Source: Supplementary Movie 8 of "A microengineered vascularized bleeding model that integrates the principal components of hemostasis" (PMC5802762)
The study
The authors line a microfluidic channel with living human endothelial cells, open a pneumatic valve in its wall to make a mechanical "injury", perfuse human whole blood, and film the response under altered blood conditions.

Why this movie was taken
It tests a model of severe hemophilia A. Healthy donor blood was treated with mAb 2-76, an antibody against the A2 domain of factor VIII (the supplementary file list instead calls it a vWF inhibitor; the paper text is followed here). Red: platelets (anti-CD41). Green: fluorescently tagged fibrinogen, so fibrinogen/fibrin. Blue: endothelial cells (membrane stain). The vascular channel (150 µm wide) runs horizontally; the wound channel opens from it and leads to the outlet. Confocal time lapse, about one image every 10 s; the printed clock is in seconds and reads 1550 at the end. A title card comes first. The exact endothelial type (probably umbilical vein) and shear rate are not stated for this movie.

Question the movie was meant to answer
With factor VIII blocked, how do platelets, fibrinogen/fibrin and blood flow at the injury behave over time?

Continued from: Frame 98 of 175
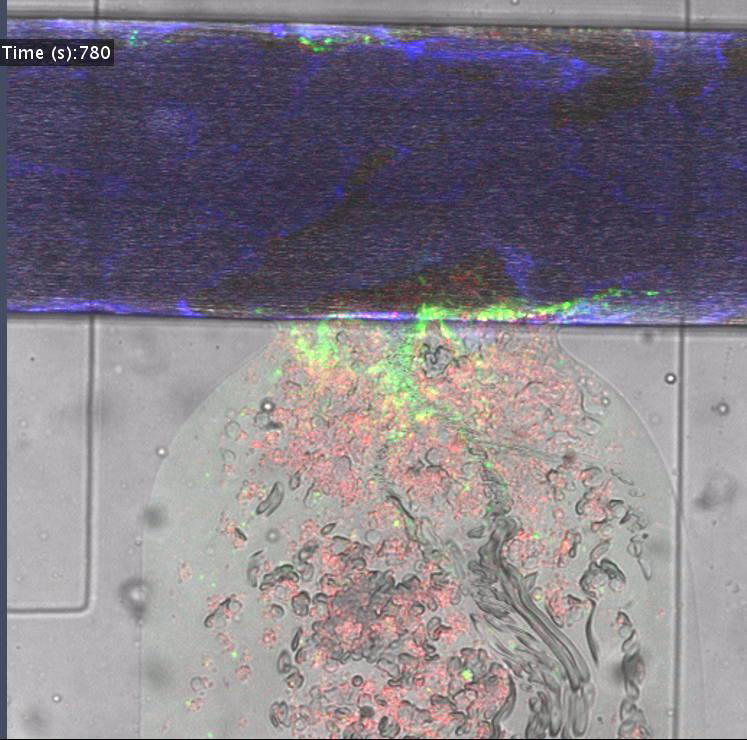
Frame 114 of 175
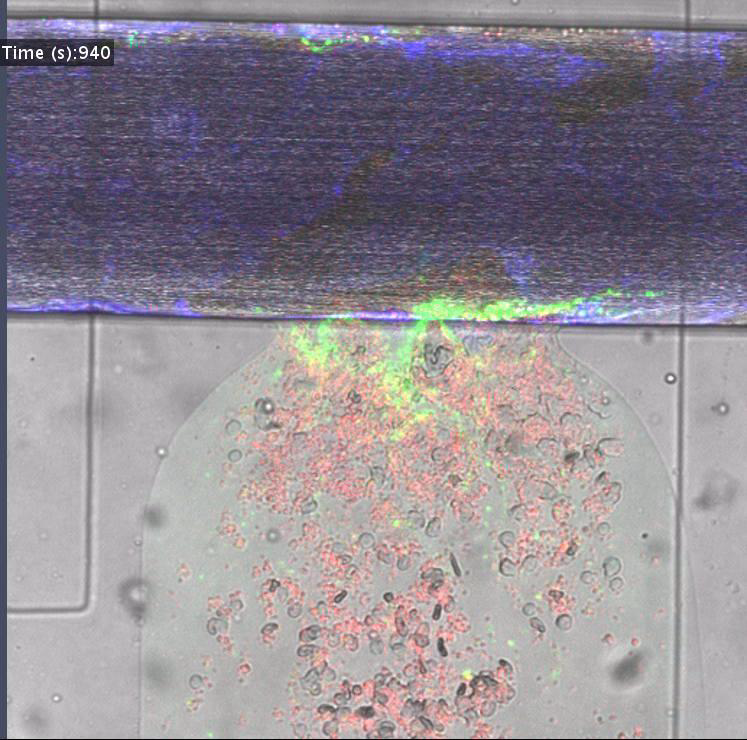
The plug has finally shut off the bulk of the bleeding, so the stalemate at 780 s has broken. The leaks do not shrink smoothly. At 790 s the side branch swells and takes most of the outflow while the main channel falls to a single strand; the main channel then reopens, and the branch fades after 820 s. At 830 s the main channel alone still carries many red cells, already thick and drawn out as if slowing; only a few strands remain at 840–850 s, and by 860 s it is empty. It shows no stream in the later views to 940 s, longer than the earlier brief closures. The red cells left behind are mostly scattered, rounded or edge-on discs, as expected when flow nearly stops, though a drawn-out cell on the flank at 910 s suggests slight seepage. Blood still streaks along the vessel, so supply has not failed.

The closure probably occurred at the throat beside the mouth's cell clump. Red-cell streaks cut through the fibrinogen-rich deposit there until 830 s; afterwards it looks continuous, and fibrinogen thickens along the torn lining. This shifts weight from platelet packing alone toward a platelet–fibrin seal, since slower flow would let thrombin accumulate locally. Fibres remain unresolved, and the deeper platelets still largely lack fibrinogen, so the seal may be shallow and breakable.

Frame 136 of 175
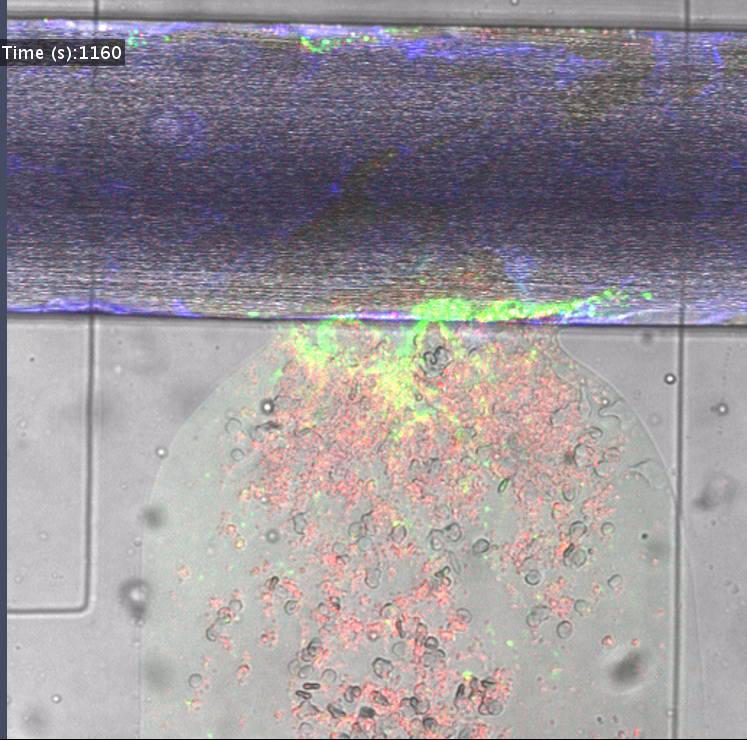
The seal is holding, so the closure at about 860 s has now lasted some five minutes, far longer than any earlier pause. No red-cell stream crosses the plug between 940 and 1160 s, while blood still streaks along the vessel. Platelets fill in more evenly beside the mouth's cell clump, and fibrinogen overlaps CD41 a little more in the throat. Its extent changes only modestly, so the plug is consolidating more than growing. With flow nearly stopped, trapped thrombin and agonists could strengthen platelet bonds and polymerise some fibrin, but no fibres are resolved.

The seal is probably not watertight. Loose red cells farther in still rearrange, and the deeper cluster holds fewer of them by 1160 s, consistent with slow seepage. Along the flank beyond the cell clump, pale elongated cells hold their place from about 1120 s; they may be leukocytes spreading there, or tethered red cells. The deeper platelets remain mostly poor in fibrinogen, so stability still seems to rest on the throat.

Factor VIII blockade has therefore not prevented closure here. Nor is closure clearly late: in this study's healthy-blood movie the main stream stops at about 820 s. One run of each cannot settle timing.

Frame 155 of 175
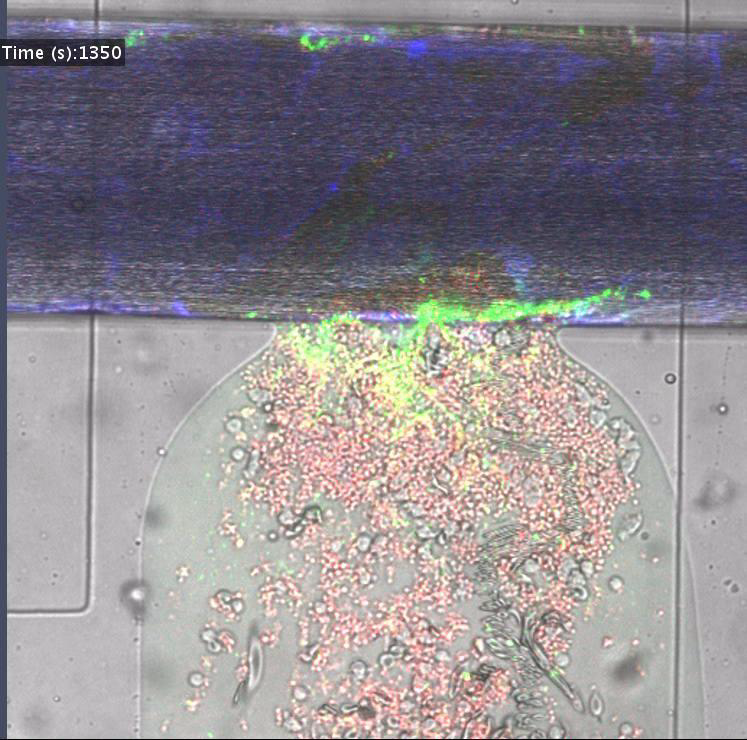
The seal has failed: the closure lasted about six minutes, and the wound is rebleeding. The first sign comes at 1230–1240 s, when streaked red cells reappear beyond the plug on the side past the mouth's cell clump. The stream flickers until about 1290 s, then at 1300–1310 s compressed red-cell streaks run straight through the plug just beside the fibrinogen-rich throat. They fade by 1330 s, and by 1350 s a different, winding route carries the flow farther to that side and on into the deeper cluster, where red cells crowd and elongate. The leak thus opened, nearly closed and reopened on a new path.

These paths run through CD41-rich platelets with less fibrinogen than the throat, while the throat itself holds. Platelet bonds there probably yielded to vessel pressure where fibrin was thin, which factor VIII blockade could explain, though a pressure change could also contribute. The region is not fibrinogen-free: specks line the channel and the signal on its platelets creeps upward. Platelets look sharper from 1260 s through refocusing, so I would not infer growth or contraction.

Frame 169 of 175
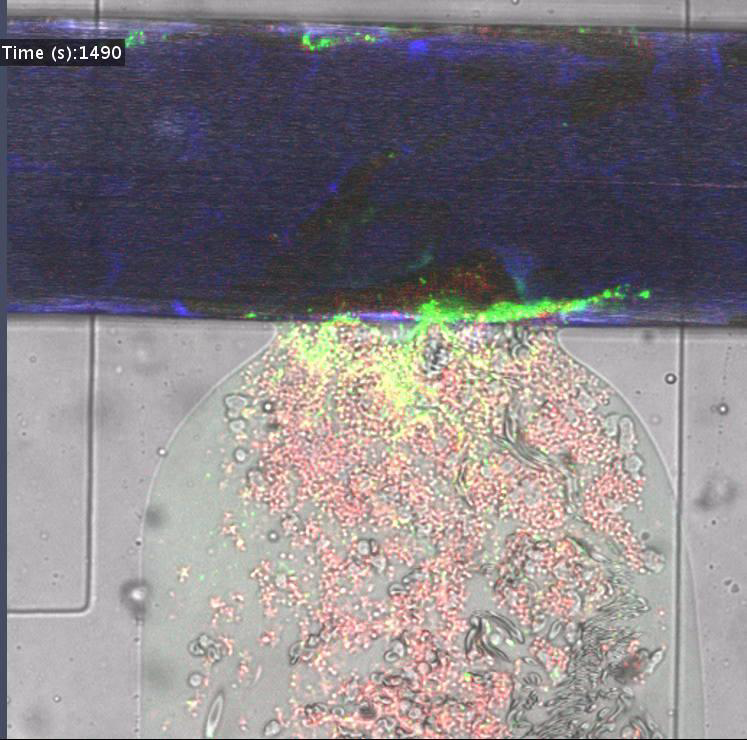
The plug keeps rebleeding through its weaker side, so the breach at 1350 s has become a lasting, unstable leak. Red cells continue to use the winding channel beyond the mouth's cell clump, but their speed fluctuates: drawn-out cells mark slower flow around 1400 s, compressed streaks return by 1420 s with a side branch nearer the throat, and streaks near the mouth recur at 1470 s. Farther in, red cells shift toward the outer flank and crowd there by 1490 s, while clear lanes separate neighbouring CD41-positive islands. Platelet contacts probably keep opening and partly resealing under flow.

The fibrinogen-rich throat scarcely changes, and most deeper platelets carry little signal. Poor fibrin reinforcement where the plug leaks is therefore plausible, though not factor VIII blockade as its proven cause.

At 1490 s the channel's cells are drawn out again, and the vessel beside the wound turns darker and loses its bright streaks. Less light means more red cells in the path, not fewer: in the companion movies the lumen darkens as blood replaces clear fluid. A pocket of denser, more viscous blood could have slowed the leak, as could a passing block. This is one view, so I would not call it resealing.

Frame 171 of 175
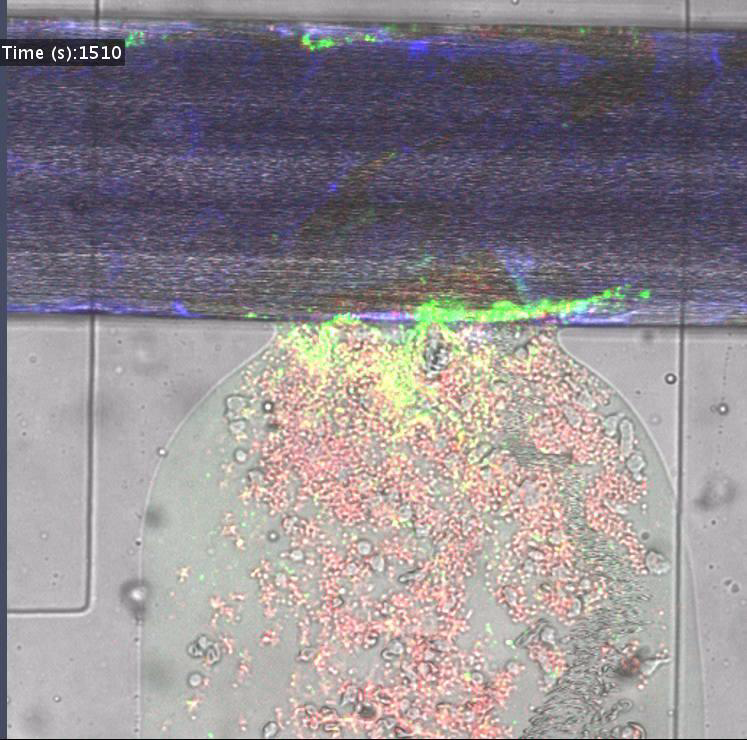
The leak has sped up again, so the slowdown at 1490 s was a fluctuation, not hemostasis. By 1500 s finely compressed red-cell streaks replace the drawn-out cells along the winding channel beyond the mouth's cell clump, and at 1510 s they run almost unbroken from the mouth to the outer flank. Red cells in the side strand and around the deeper cluster are largely gone, so flow now concentrates in one main path. Platelets border this channel without bridging it; fast flow probably pulls at their contacts and washes away ADP and thrombin.

The vessel brightens over the same 20 s, first near the wound side, as expected if a pocket of red-cell-rich blood passes and plasma gaps return. That may have helped the leak recover. The leak is already fast while most of the vessel is still dark, however, so release of a partial blockage in the channel fits equally well.

The fibrinogen-rich throat neither spreads nor yields, and the leak still runs beside it.

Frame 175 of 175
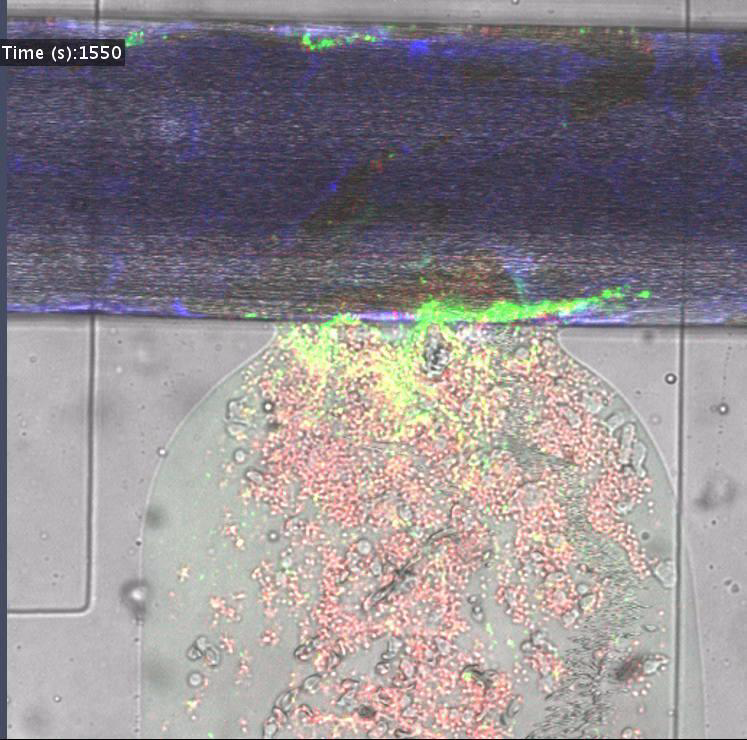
The plug ends the experiment still leaking, 1550 s in, with the same breach beside its fibrinogen-rich throat. Compressed red-cell streaks mark fast flow along the winding channel in every view from 1520 to 1550 s. The vessel darkens beside the wound again at 1530 s and clears by 1540 s, yet this time the leak does not slow. Changes in the passing blood therefore do not set the leak's speed on their own; the open gap between platelets persists through them.

At 1530 s, drawn-out red cells also appear among the deeper central platelets, and by 1550 s a diagonal strand lies there. Blood is probably seeping slowly between loosely bonded platelets, though no feeding path is clear.

Fibrinogen stays concentrated at the throat and torn lining, with only sparse specks on the other platelets. Overall, platelets adhered, accumulated and closed the wound for about six minutes, yet rebled where fibrinogen was less dense. That fits weak thrombin amplification with factor VIII blocked. Attributing the failure to it needs healthy blood followed equally long, repeated runs and fibrin-specific evidence.

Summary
The endothelial channel carries flowing blood. Opening the wound tears its lining, so platelets and coagulation must seal the breach against vessel pressure. Bleeding is visible by 10 s, and CD41-positive platelets stick by 20 s, probably through von Willebrand factor and matrix, neither of which needs factor VIII. They form a porous deposit that diverts blood, but fast outflow breaks through by 220–230 s. Platelets then rebuild. Fibrinogen signal rises clearly from about 380 s at the throat and torn lining, while leak paths close and reopen until about 830 s.

By 860 s the main stream stops, and only probable seepage remains until about 1230 s. Flow then reappears beyond the mouth's cell clump, crosses the plug beside the throat at 1300–1310 s, shifts to a winding path by 1350 s, and still runs at 1550 s. Adhesion and packing, with some fibrinogen at the throat, can therefore halt bulk bleeding for about six minutes here. The plug probably yields where fibrin reinforcement is thin.

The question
With factor VIII blocked, platelets adhere early and build a large deposit (frames 22–28), but it breaches by frame 43. Fibrinogen signal strengthens from about 380 s and stays densest at the throat and torn lining; on the deeper platelets it stays weak, though it creeps up late (frames 65–175). Bulk bleeding stops at about 860 s (by frame 114; still closed at frame 136) and resumes from about 1230 s (frames 143–175).

Companion movies give partial controls. In healthy blood, fibrinogen becomes clear only from about 580–660 s and streaming stops at about 820 s, so this movie shows no clear delay in fibrinogen or first closure. Healthy fibrinogen does spread farther into the wound, and no stream returns before that movie ends at 930 s, too early to test for late rebleeding. Hemophilia A patient blood builds dense platelets with almost no fibrinogen in the wound, and red cells still fill it at 2640 s. The treated blood thus looks intermediate. In other flow work severe factor VIII deficiency did not support fibrin fibres (PMC3827262). Donors and image settings may differ, each condition is one run, and the label does not separate fibrinogen from fibrin, so the mechanism is only partly answered.

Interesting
Fibrinogen also collects on the vessel wall opposite the wound, as specks at 80–230 s and clear deposits by 1160 s. The healthy and hemophilia movies show the same, so it probably belongs to the device or its endothelium rather than to the antibody. The cause is uncertain. Staining VE-cadherin, tissue factor and fibrin, with an uninjured channel as control, would test this.

The late leak skirts the fibrinogen-rich throat and crosses platelets with less fibrinogen. Local fibrin may decide where a plug yields. I am confident of the location, less of the cause; the throat itself leaked until 830 s. Fibrin-specific antibody, a thrombin sensor, and factor VIII replacement or the polymerisation blocker GPRP could test it.

Pale, rounded cells stay within the deeper platelet clusters, which enlarge and merge around them. They may be leukocytes seeding platelet islands through P-selectin and PSGL-1: in the study's CD15 movie, neutrophils gather at the mouth and along the wound. Their persistence is clear, their identity likely, their role a guess. CD15 and nuclear stains in this assay, P-selectin blockade, or leukocyte depletion would discriminate.

